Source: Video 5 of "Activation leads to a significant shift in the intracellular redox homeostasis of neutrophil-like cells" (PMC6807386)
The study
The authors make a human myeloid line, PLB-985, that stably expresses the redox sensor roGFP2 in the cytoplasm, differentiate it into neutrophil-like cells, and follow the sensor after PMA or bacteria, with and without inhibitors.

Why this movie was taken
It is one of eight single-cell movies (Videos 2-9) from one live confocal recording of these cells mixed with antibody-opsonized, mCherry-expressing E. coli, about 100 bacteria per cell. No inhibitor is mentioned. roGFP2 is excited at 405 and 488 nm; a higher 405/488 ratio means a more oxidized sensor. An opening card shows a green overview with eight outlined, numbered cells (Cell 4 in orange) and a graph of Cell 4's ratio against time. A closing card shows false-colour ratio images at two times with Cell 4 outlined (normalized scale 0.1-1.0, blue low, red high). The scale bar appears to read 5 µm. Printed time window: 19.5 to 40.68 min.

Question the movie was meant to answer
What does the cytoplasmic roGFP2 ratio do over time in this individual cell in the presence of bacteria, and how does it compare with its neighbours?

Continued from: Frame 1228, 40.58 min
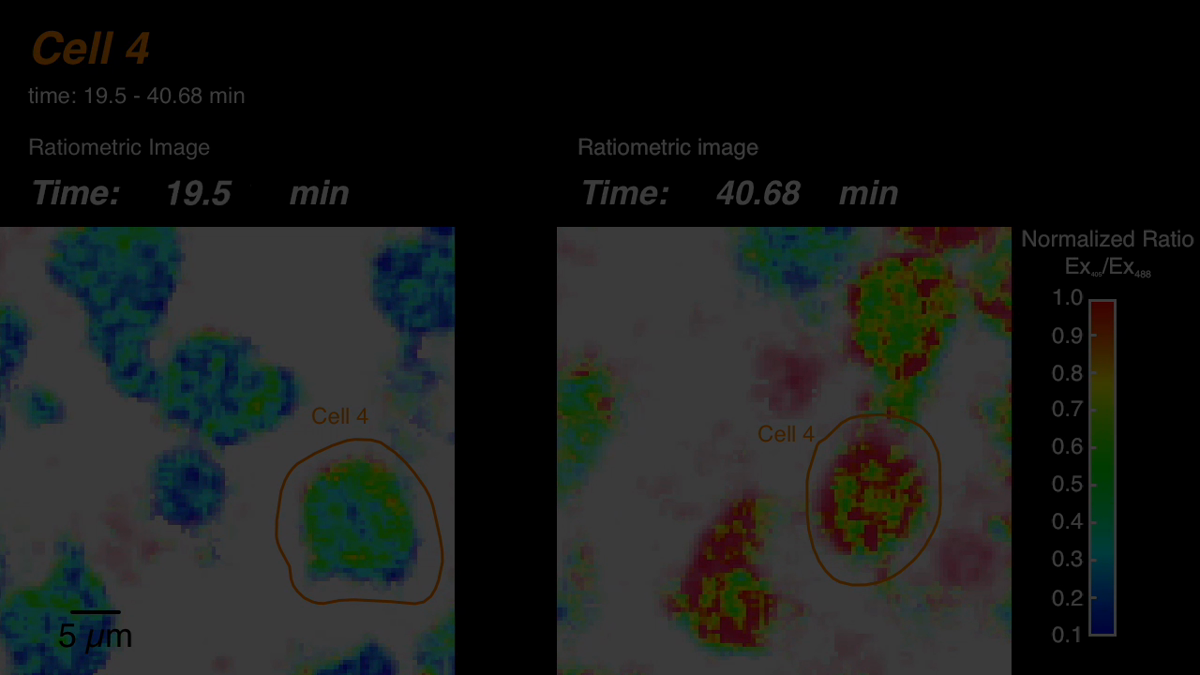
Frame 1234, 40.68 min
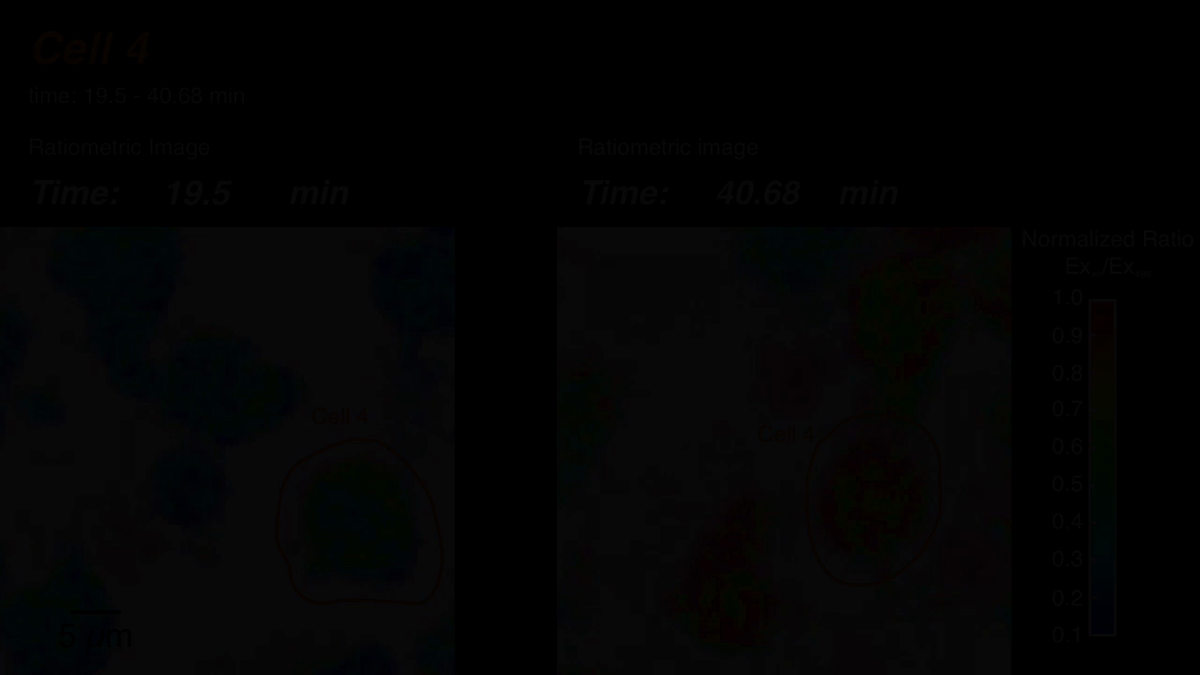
Cell 4 and its neighbours do not change here. Both clocks stay at 19.5 and 40.68 min as the display fades almost to black, and the shifts in apparent ratio come from that fade, so the cells' final state stands.

What remains to explain is the pace. Cell 4's cytoplasm took about 21 minutes to go from an average near 0.45 to 0.87, about 0.02 per minute, close to the graph's fitted 0.016. That average hides faster episodes: its three rises ran at about 0.06-0.07 per minute, matching the 0.062 plotted for the steadily oxidizing Cell 5. Cell 4 is slow overall because its rises were interrupted by partial recoveries. In airway epithelial cells, added peroxide drives cytoplasmic roGFP2 to its maximum within minutes, and single cells can recover partly despite continuing ozone exposure (PMC3621206). Cell 4's course therefore probably follows a shifting balance, with oxidant supply, perhaps from successive phagosomes, at times exceeding and at times falling below NADPH-fed reduction. Unfused roGFP2 depends on the cell's own glutaredoxin, so sensor lag could smooth faster bursts.

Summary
These neutrophil-like cells bind antibody-coated bacteria. In neutrophils, Fc-receptor uptake activates NADPH oxidase, and peroxide derived from its superoxide can enter the cytoplasm. NADPH-fed glutathione and thioredoxin systems oppose it. roGFP2 mainly reports the resulting glutathione balance.

On the recording's clock, Cell 4 starts at 19.5 min as the most oxidized cell nearby, averaging about 0.45, with bacteria already at its margin. It holds there until about 22 min, rises to 0.7 by 26.6 min as mCherry spreads through its section, then recovers to 0.53 by 28.4-29.5 min. It climbs to 0.80 at 35.4-36 min, eases to 0.73 at 37.4-38.5 min, and ends at 0.87 at 40.68 min, with mCherry along its margin. Oxidant supply probably exceeds reduction overall, while reduction regains ground at intervals. Later frames only hold and fade the endpoints.

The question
Cell 4's cytoplasm becomes more oxidized, in three rises separated by two partial reversals. The ratio images reproduce the shape of the opening graph closely; the graph's time axis runs about 5% ahead of the clock, so its dips near 24, 30 and 40 are the lows at about 22, 29 and 38 min. Cell 4 can be followed throughout, although at 31.7-32.4 min it nearly leaves the imaged plane. The reversal at 27-29 min is its own, since neighbours do not share it; the one at 37-38 min is less secure, because the lower neighbour eases too. Changing section may exaggerate both.

Neighbours are answered only partly. Most start lower (0.1-0.35); at the end the lower neighbour matches Cell 4, others are intermediate, and the uppermost stays near 0.35. Cells enter and leave, and no neighbour is plotted here. Neighbours as dim as Cell 4 have low as well as high ratios, so weak signal does not explain its rise. The cause is untested without inhibitor or bacteria-free controls.

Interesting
1. Cell 4 oxidizes in bursts. Each rise runs at about 0.06-0.07 per minute, the rate of the steadily oxidizing Cell 5, and pauses or reversals make it slow overall. The first two rises begin as mCherry increases inside the cell or at its rim, so successive phagosomes could drive them. Confidence is moderate in the bursts and low in the link, since uptake is not resolved in single sections. Test with z-stacks, an outside-only bacterial stain and many cells, with and without an NADPH oxidase inhibitor.

2. Bacterial association does not predict oxidation. Some bacteria-bearing neighbours stay at 0.1-0.3 while others reach 0.8-1.0. Cells may differ in engulfed load, oxidase activity or NADPH supply. I am confident of the spread, not its cause. Free bacteria also show high apparent ratios, so points over bacteria should be excluded. Test by counting internalized bacteria per cell, then measuring oxidase expression and the response to a fixed peroxide dose.

3. Cell 4 keeps remodelling while oxidized. At an average ratio near 0.73 it still extends a branched trailing process at 37.6-38.6 min and draws it in, so this degree of oxidation does not stop it changing shape. It is rounded at its highest ratio, near 40 min, but it also rounds earlier. Test by tracking shape and ratio together, with oxidase inhibited or peroxide added without bacteria.

